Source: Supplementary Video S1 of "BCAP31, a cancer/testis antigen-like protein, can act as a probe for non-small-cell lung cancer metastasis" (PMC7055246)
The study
The authors lower or raise BCAP31, an endoplasmic reticulum protein, in three human non-small-cell lung cancer lines (A549, GLC-82, PLA-801D) and compare cell behaviour, including movement, area and optical thickness.

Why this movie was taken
It is the first of 23 HoloMonitor M4 recordings, one per cell line or condition. By the order in the supplement it shows plain A549 cells with no transfection, a reference for the other A549 movies. Imaging is label-free digital holographic microscopy of live cells with a low-power 635 nm laser; there is no fluorescent marker. One panel, drawn as a tilted surface view. Brightness follows the grey scale at left (0 to 13 µm, brighter is higher; probably optical thickness). The top bar spans 200 µm; because of the perspective it may not hold across the whole field. The methods give images every 15 min for 96 h, but no clock is printed, so the span and frame interval of this file are unsure.

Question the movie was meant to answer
How do untransfected A549 cells behave over time in position, shape, thickness and number?

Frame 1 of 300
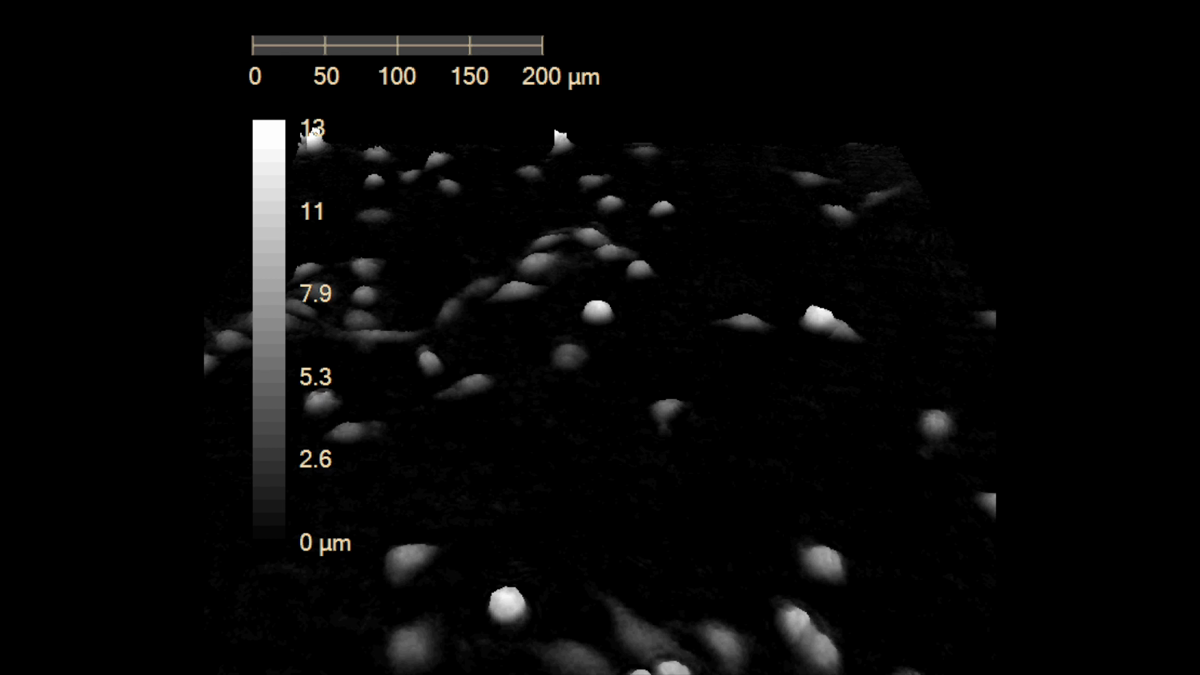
These are living A549 cells, a human lung adenocarcinoma line with alveolar type II-like features, growing attached to a dish with their normal BCAP31. BCAP31 is an endoplasmic reticulum membrane protein known from other work to help sort and export membrane proteins and to take part in apoptosis signalling. This untransfected culture sets the baseline for motility, spreading and growth. The contrast comes from the optical delay each cell adds, which depends on its thickness and its protein-rich contents. An attached cell normally flattens through integrin adhesions and crawls by pushing out actin at its front while myosin pulls in its rear; before dividing, it rounds up and thickens.

At the start the culture is sparse, with ample open substrate for migration and proliferation. Many cells stand alone, while others form a curved chain and a loose group, where cell-cell contacts are likely. Most are low to moderate in thickness, and several are spindle- or teardrop-shaped, suggesting spreading and polarity, though one frame cannot show movement. A few are compact, round and much thicker; these could be mitotic, weakly attached or dying, and their later behaviour should decide. A closely apposed thick pair in the foreground could be recent daughters or simply neighbours.

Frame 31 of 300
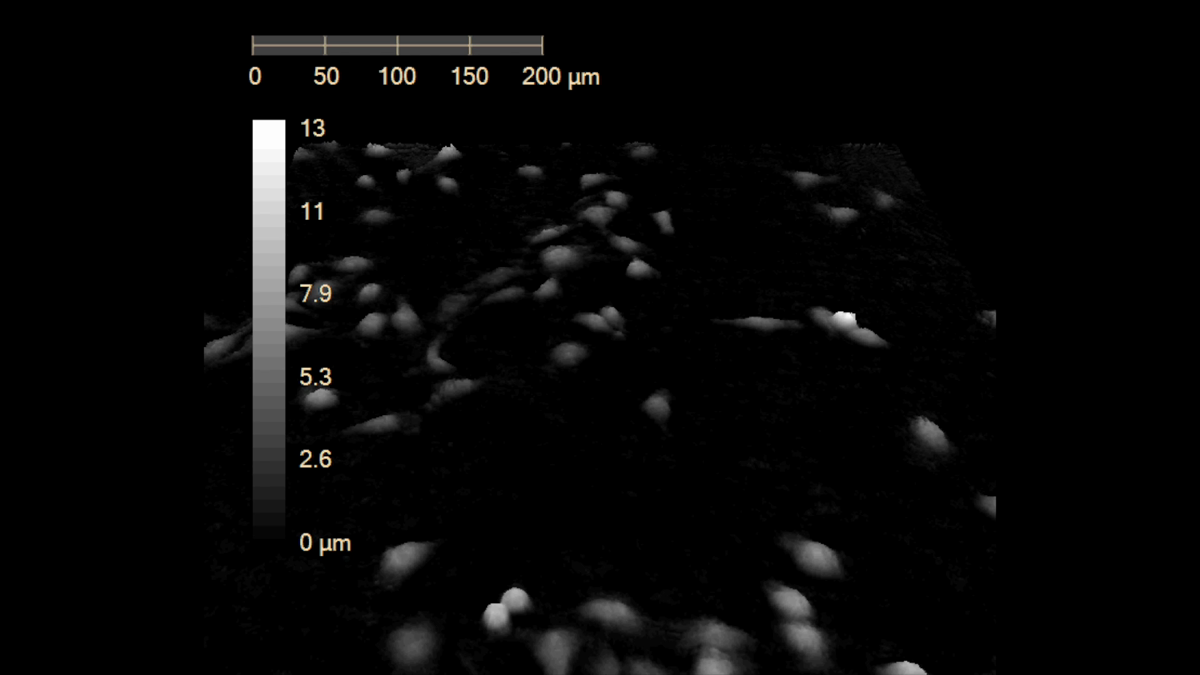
The A549 cells are proliferating: several pass through mitosis and begin returning to the attached state. This settles part of the earlier uncertainty, because the thick round cells beside the chain and in the foreground each split into two similar-sized cells, as expected of mitosis rather than death. A low, elongated cell in the chain shows the whole sequence: it rounds up and thickens, divides, and its daughters flatten again. Underneath, adhesions probably loosen while cortical actomyosin tension and osmotic pressure round the cell, then an actomyosin ring cleaves it and the daughters rebuild integrin adhesions.

Respreading varies. The daughters beside the chain soon become low and irregular, while the foreground pair stays thick and round. The thick cell on the right also separates into two lobes, probably a division, but an overlapping neighbour makes this uncertain.

Between divisions, a spindle cell to the left of that pair lengthens and thins, while the isolated central cell changes shape with little net travel. The open substrate is still largely unoccupied.

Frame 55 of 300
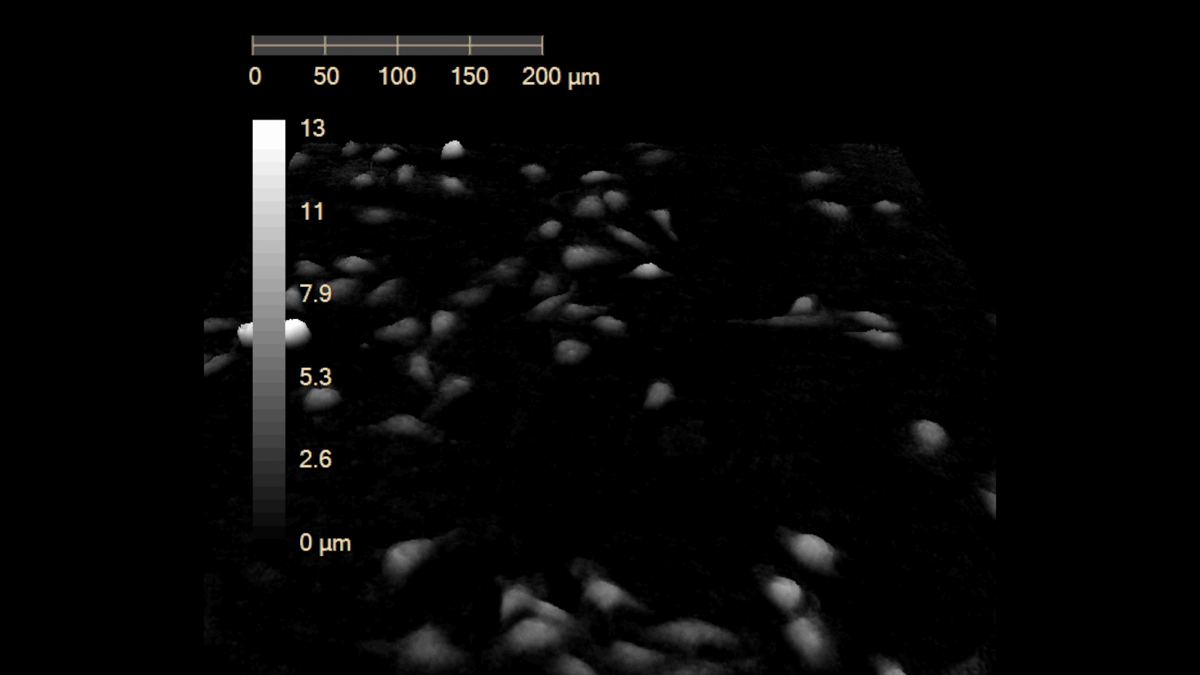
The A549 cells are finishing one round of division while another begins. The thick foreground daughters have re-entered the attached state, but not together: one flattens while its sister stays round, then both become low and elongated. This makes their earlier thickness look like a delay in rebuilding adhesions rather than death. Integrin contacts and actin-driven spreading have probably replaced the tense mitotic cortex.

The two-lobed cell on the right also loses its thickness and resolves into separate low cells beside the spindle cell and the overlapping neighbour, strengthening the case for division. At the left edge, an elongated cell thickens and rounds, probably entering mitosis. It now shows two very thick parts, perhaps new daughters, but the height scale hides the middle.

The curved chain loosens into more distinct cells, and a separate hooked cell near its lower end draws its process in and becomes short and straight, suggesting that contacts are being remodelled. In the upper group, one cell holds a faint curved rim ahead of its body for several images in a row, probably a lamellipodium too thin to show between rim and body. The isolated central cell still changes shape with little net travel, so motility differs between cells.

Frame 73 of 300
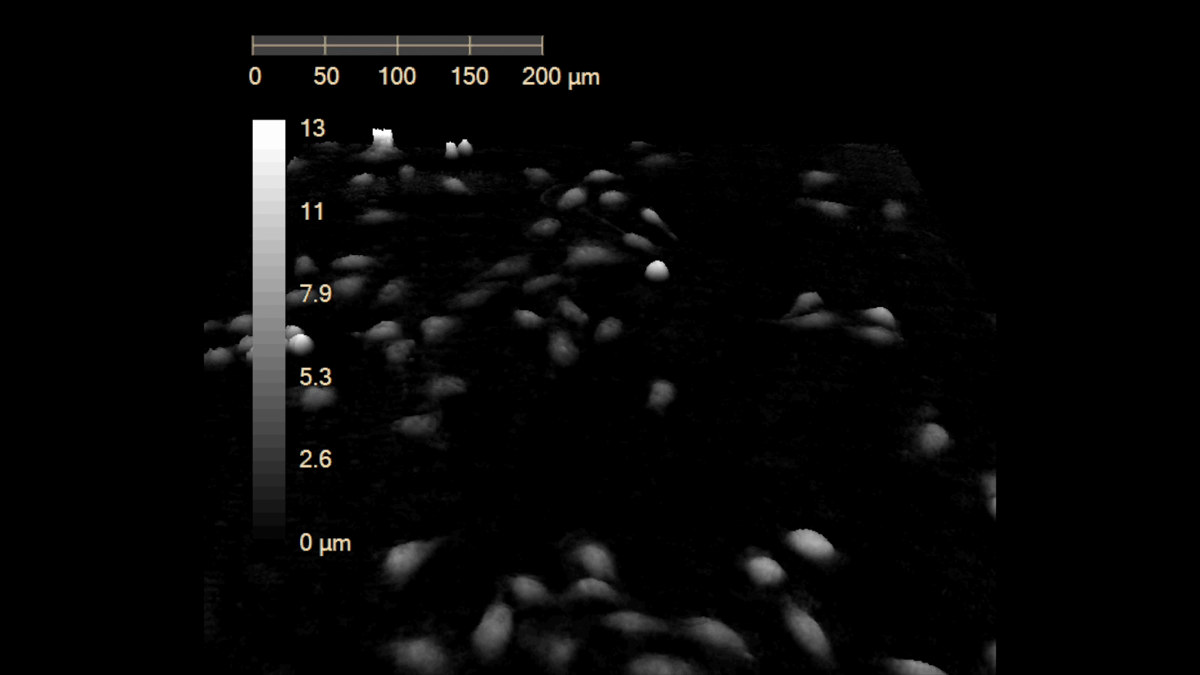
The A549 cells continue to divide, staggered as expected of an unsynchronised culture, and crawl by extending a front and then releasing the rear. At the far edge, a thick cell thickens further and then becomes two small bodies, consistent with division. A low neighbour there rises sharply, and a moderately thick cell with flared edges, at the border of the upper group, draws those edges in and rounds into a tall dome; both are probably entering mitosis, though neither has split. The left-edge pair is losing thickness, with one part still round, favouring daughters respreading out of step.

In the foreground group, a cell with a faint, thin sheet on one side and a long tail opposite loses the tail late as its body shifts toward the sheet. This fits actin-driven protrusion followed by myosin-powered rear detachment. The right-hand spindle cell also draws in its long process, and two touching foreground cells separate, so contacts here are reversible.

The isolated central cell briefly takes a round outline but stays near 5 to 6 µm high on the printed scale, far below the tall rounded cells, then becomes irregular again. A round outline without a rise in height is therefore not a sign of mitosis.

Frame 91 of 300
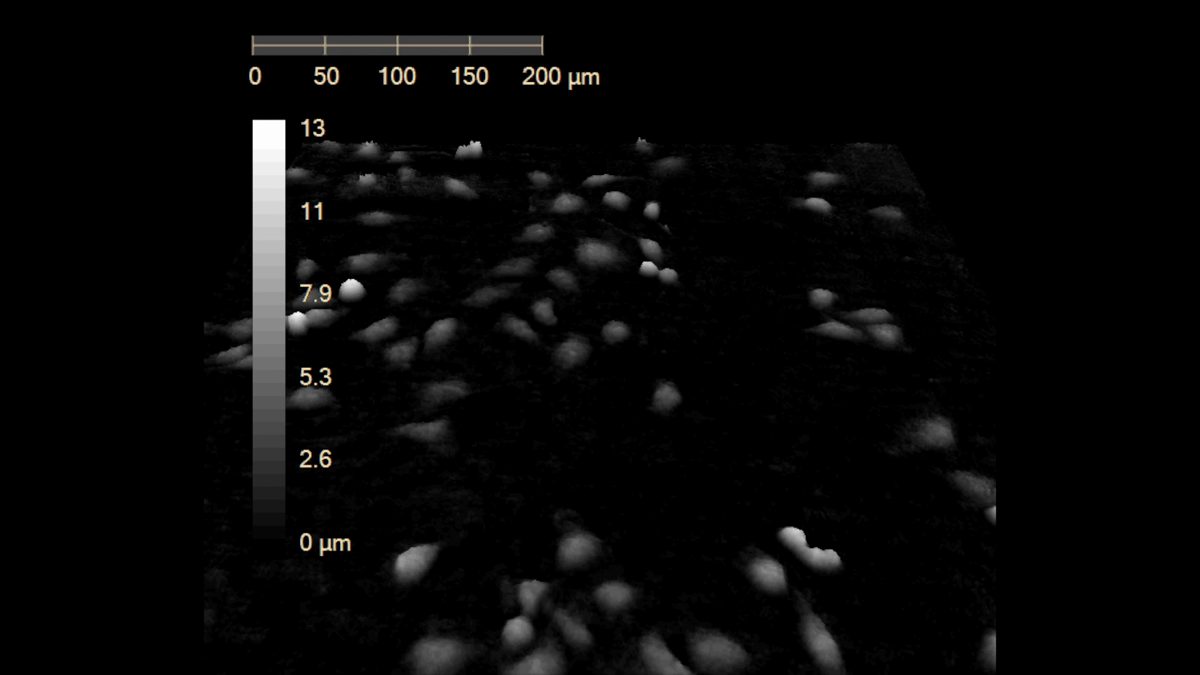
The A549 population keeps adding cells through staggered mitoses. The thick dome below the upper group divides early in the interval, confirming the earlier reading, and its daughters stay compact; one is now lower than the other, so respreading is probably starting unevenly. In the right foreground, an oval cell rounds and thickens, elongates, then narrows into two still-joined lobes. This fits anaphase elongation followed by cleavage-furrow closure, though chromosomes and the contractile ring are not resolved. A low cell in the left group also rounds up sharply and stays thick, probably in mitosis.

The far-edge cell that rose earlier soon drops without a clear split, so my call that it was entering mitosis is unconfirmed; its jagged peak may be a height-reconstruction error.

Between divisions, an isolated foreground cell draws in its tapered end and thickens, while a rounded cell at the right flattens. Near the right-hand spindle cell, an overlapping neighbour pulls clear, and the foreground group rearranges: again, contacts are loose, probably because adhesions turn over while actomyosin reshapes each cell.

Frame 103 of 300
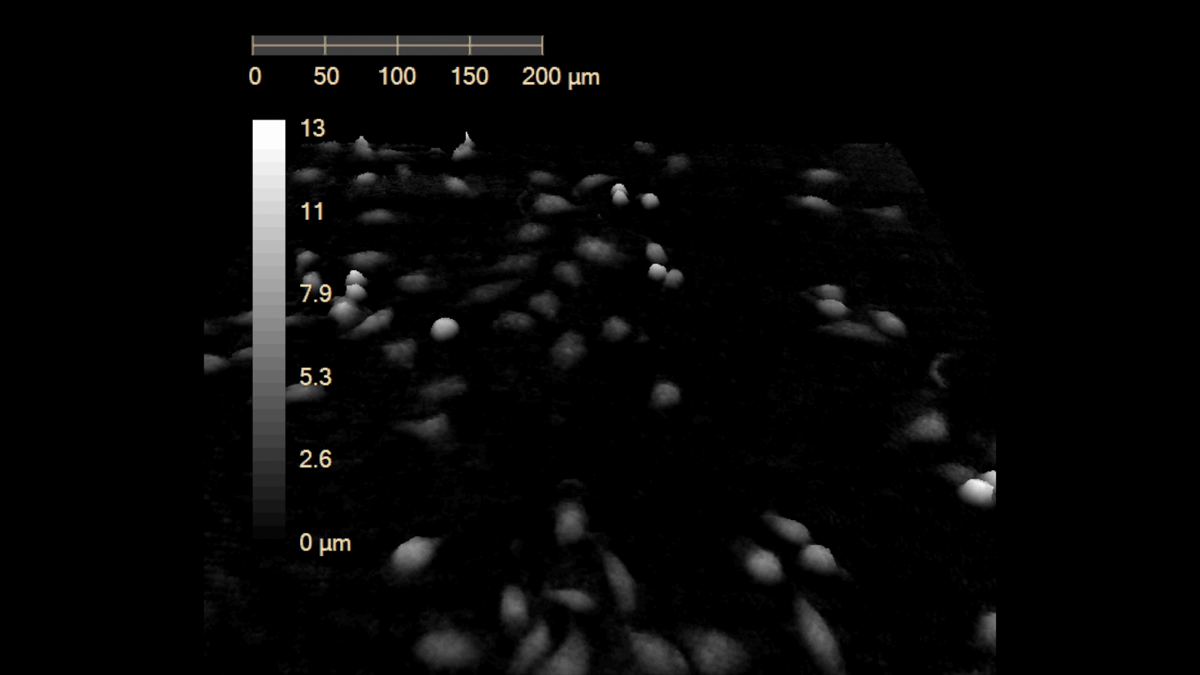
The A549 culture keeps adding cells, and mitotic rounding now proves fairly brisk next to the slow recovery of some daughters. The two-lobed cell in the right foreground completes its split: one daughter already lengthens and flattens while its sister stays thicker. The rounded cell in the left group also divides, confirming the earlier call. In the upper group, a moderately thick cell rounds up and becomes two small bodies within this interval, yet the nearby dome's daughters remain compact, so readhesion probably limits their return. A teardrop cell in the left group rounds abruptly late on, probably entering mitosis. A thick pair at the right edge could be dividing, but it is cut off by the edge.

In the foreground group, the cell with the thin sheet moves toward the interior, a faint arc advancing ahead of its narrowing body. This strengthens the crawling interpretation: the arc is probably a ruffling lamellipodium driven by actin polymerisation. Neighbours elongate and spread apart, while the isolated central cell scarcely travels.

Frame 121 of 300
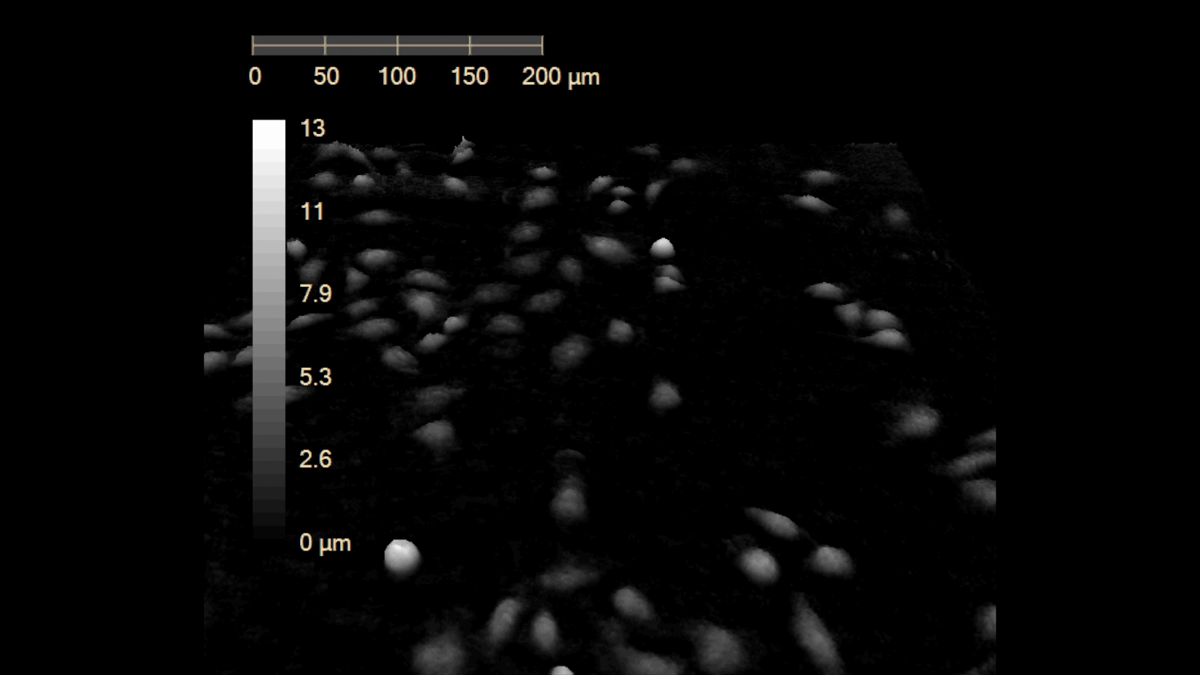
The A549 culture is recovering from a burst of divisions while new cells enter mitosis. The teardrop cell that rounded in the left group splits into two compact daughters, confirming the earlier call; they are already lowering and separating. In the upper group, the dome's long-compact daughters finally flatten late in the interval, as do the two small bodies nearby, fitting delayed readhesion rather than death. Just above the dome's daughters, a neighbour rounds and thickens. The isolated foreground cell keeps its taper at first, then pulls it in and becomes a tall sphere. Both are probably entering mitosis, but neither has split.

The thick right-edge pair drops quickly to low, elongated shapes, consistent with respreading daughters, though the edge leaves division unproven.

The thin-sheet cell advances toward the interior with its arc staying a similar distance ahead. This supports a persistent lamellipodium, with actin assembly at the front probably balanced by traction and rear retraction. The isolated central cell still barely travels.

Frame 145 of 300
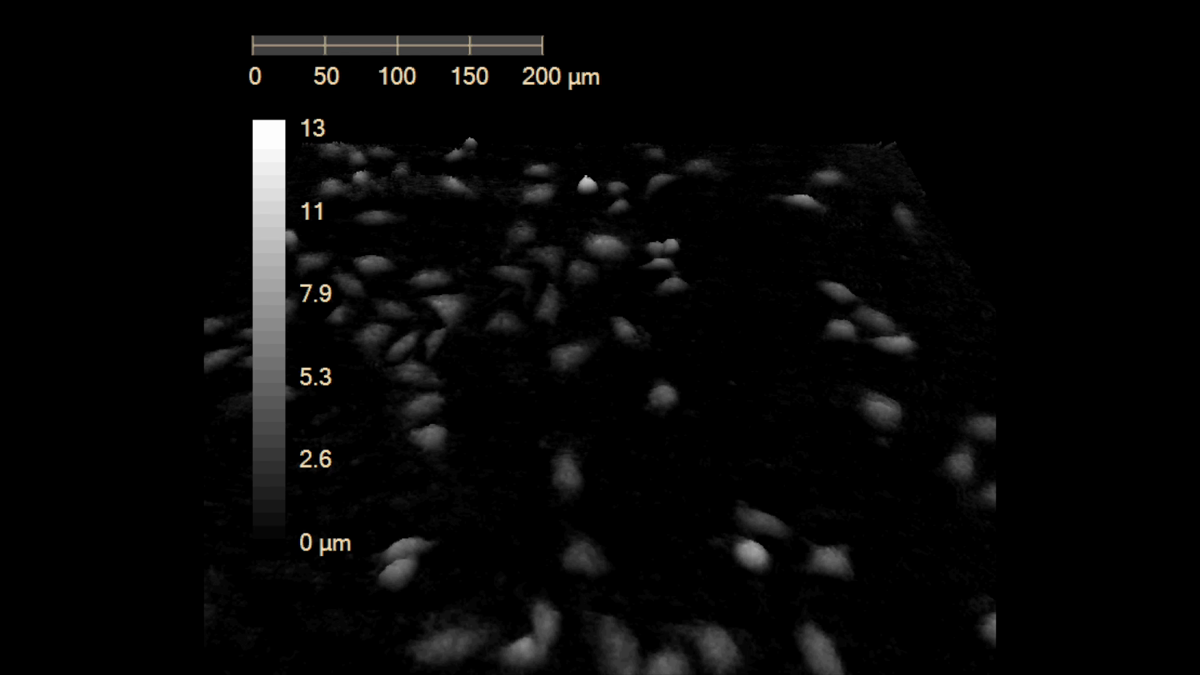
The A549 culture confirms both divisions that were pending. The tall foreground sphere cleaves into two round daughters of similar size early on, and the neighbour above the dome's daughters also becomes two bodies. Recovery again differs: the foreground daughters lower and elongate while still touching, whereas the upper pair stays small and compact, probably because readhesion is slower there. Farther back, an upper-group cell rises sharply only at the end, probably entering mitosis.

The left group's young daughters are already motile. One extends a long, thin process away from its sister, then shortens it, fitting actin-driven extension followed by myosin-powered retraction. A thick cell in the right foreground rises from about 7 to 10 µm on the printed scale and then starts to subside without dividing, a case of transient thickening that need not mean mitosis.

The thin-sheet cell edges inward, but its leading arc is almost gone by the end, so the lamellipodium is probably being remodelled or has become too thin to detect. A right-hand cell crawls inward across open substrate behind its own thin, curved front, which points the way it moves; this lamellipodial mode is therefore shared by several cells. The isolated central cell stays put.

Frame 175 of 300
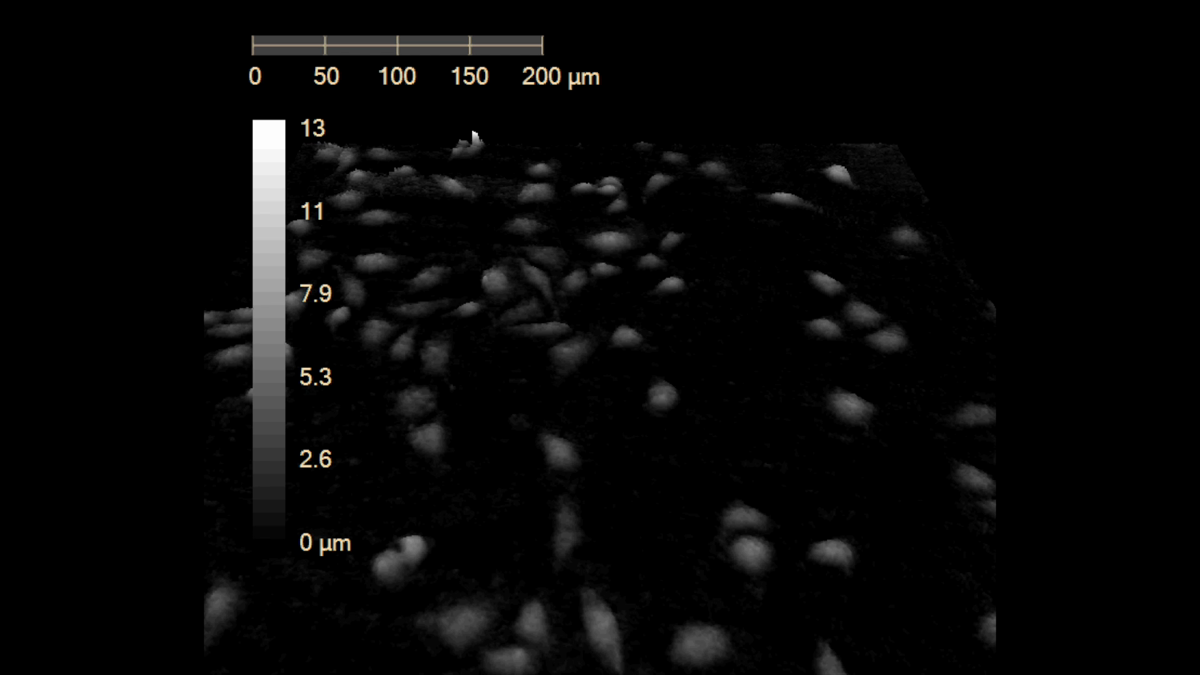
The A549 culture shifts its balance toward spreading and crawling, with one clear division. The upper-group cell that rose sharply splits into two bodies, confirming the mitosis call, and they separate and lower within this interval. The nearby small, compact pair also loses thickness at last, again fitting delayed readhesion.

The thin-sheet cell keeps crawling inward, and faint thin patches come and go ahead of it. This suggests that the lamellipodium cycles between protrusion and retraction or thinning, rather than having been lost. The low cell behind it narrows and moves the same way, perhaps independently.

In the left group, a triangular cell draws in its corners, becomes compact and crosses toward the central cluster, where a neighbour stretches into a spindle. Actomyosin contraction and adhesion turnover probably drive these changes. The foreground daughters stay touching but become rounder and thicker again, so respreading can reverse. The right foreground thick cell lowers without splitting. A cell appears at the left foreground edge while others leave the front, so cell counts reflect migration as well as division.

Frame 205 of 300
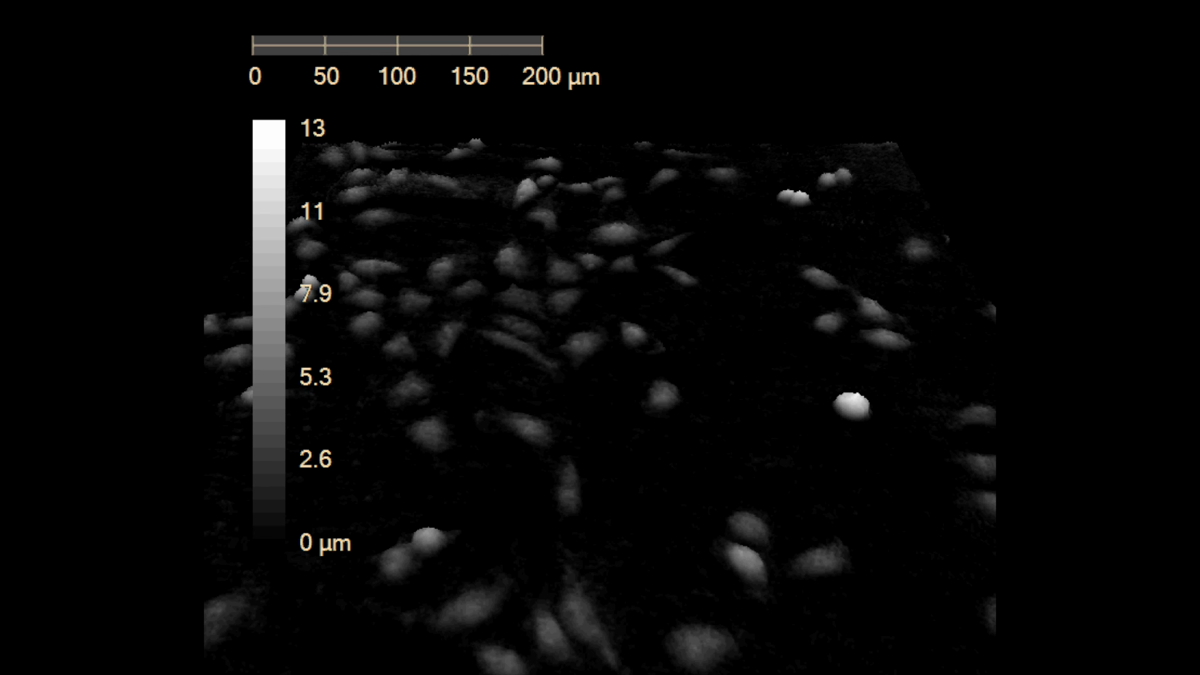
The A549 culture swings back toward mitosis while its crawlers keep moving. Near the far right, a moderately thick cell rises sharply early on and ends as two bodies. Its low, elongated neighbour then rounds into a compact, thick form and shows two lobes by the end, fitting late cleavage, although separation is not yet clear. Nearer, the right-hand cell that had been crawling inward now stays in one place: it loses its thin front, thickens modestly for several images, then abruptly becomes a tall sphere, probably in mitosis. Crawling thus stops well before rounding, as if adhesion and protrusion were already being wound down, though this one cell cannot show a link. A cell in the upper group also rises late, but this could be transient rounding.

The thin-sheet cell elongates and turns toward the left group, and its leading arc reappears ahead of a faint connecting front. This supports cycling of an actin-driven lamellipodium, with the body probably pulled after it by traction and rear contraction. The cell behind it also continues inward.

In the central cluster, the long spindle broadens into a triangle and then shortens, a reversible shape change. One left-foreground daughter flattens while its sister stays thick, so the earlier setback is reversing unevenly.

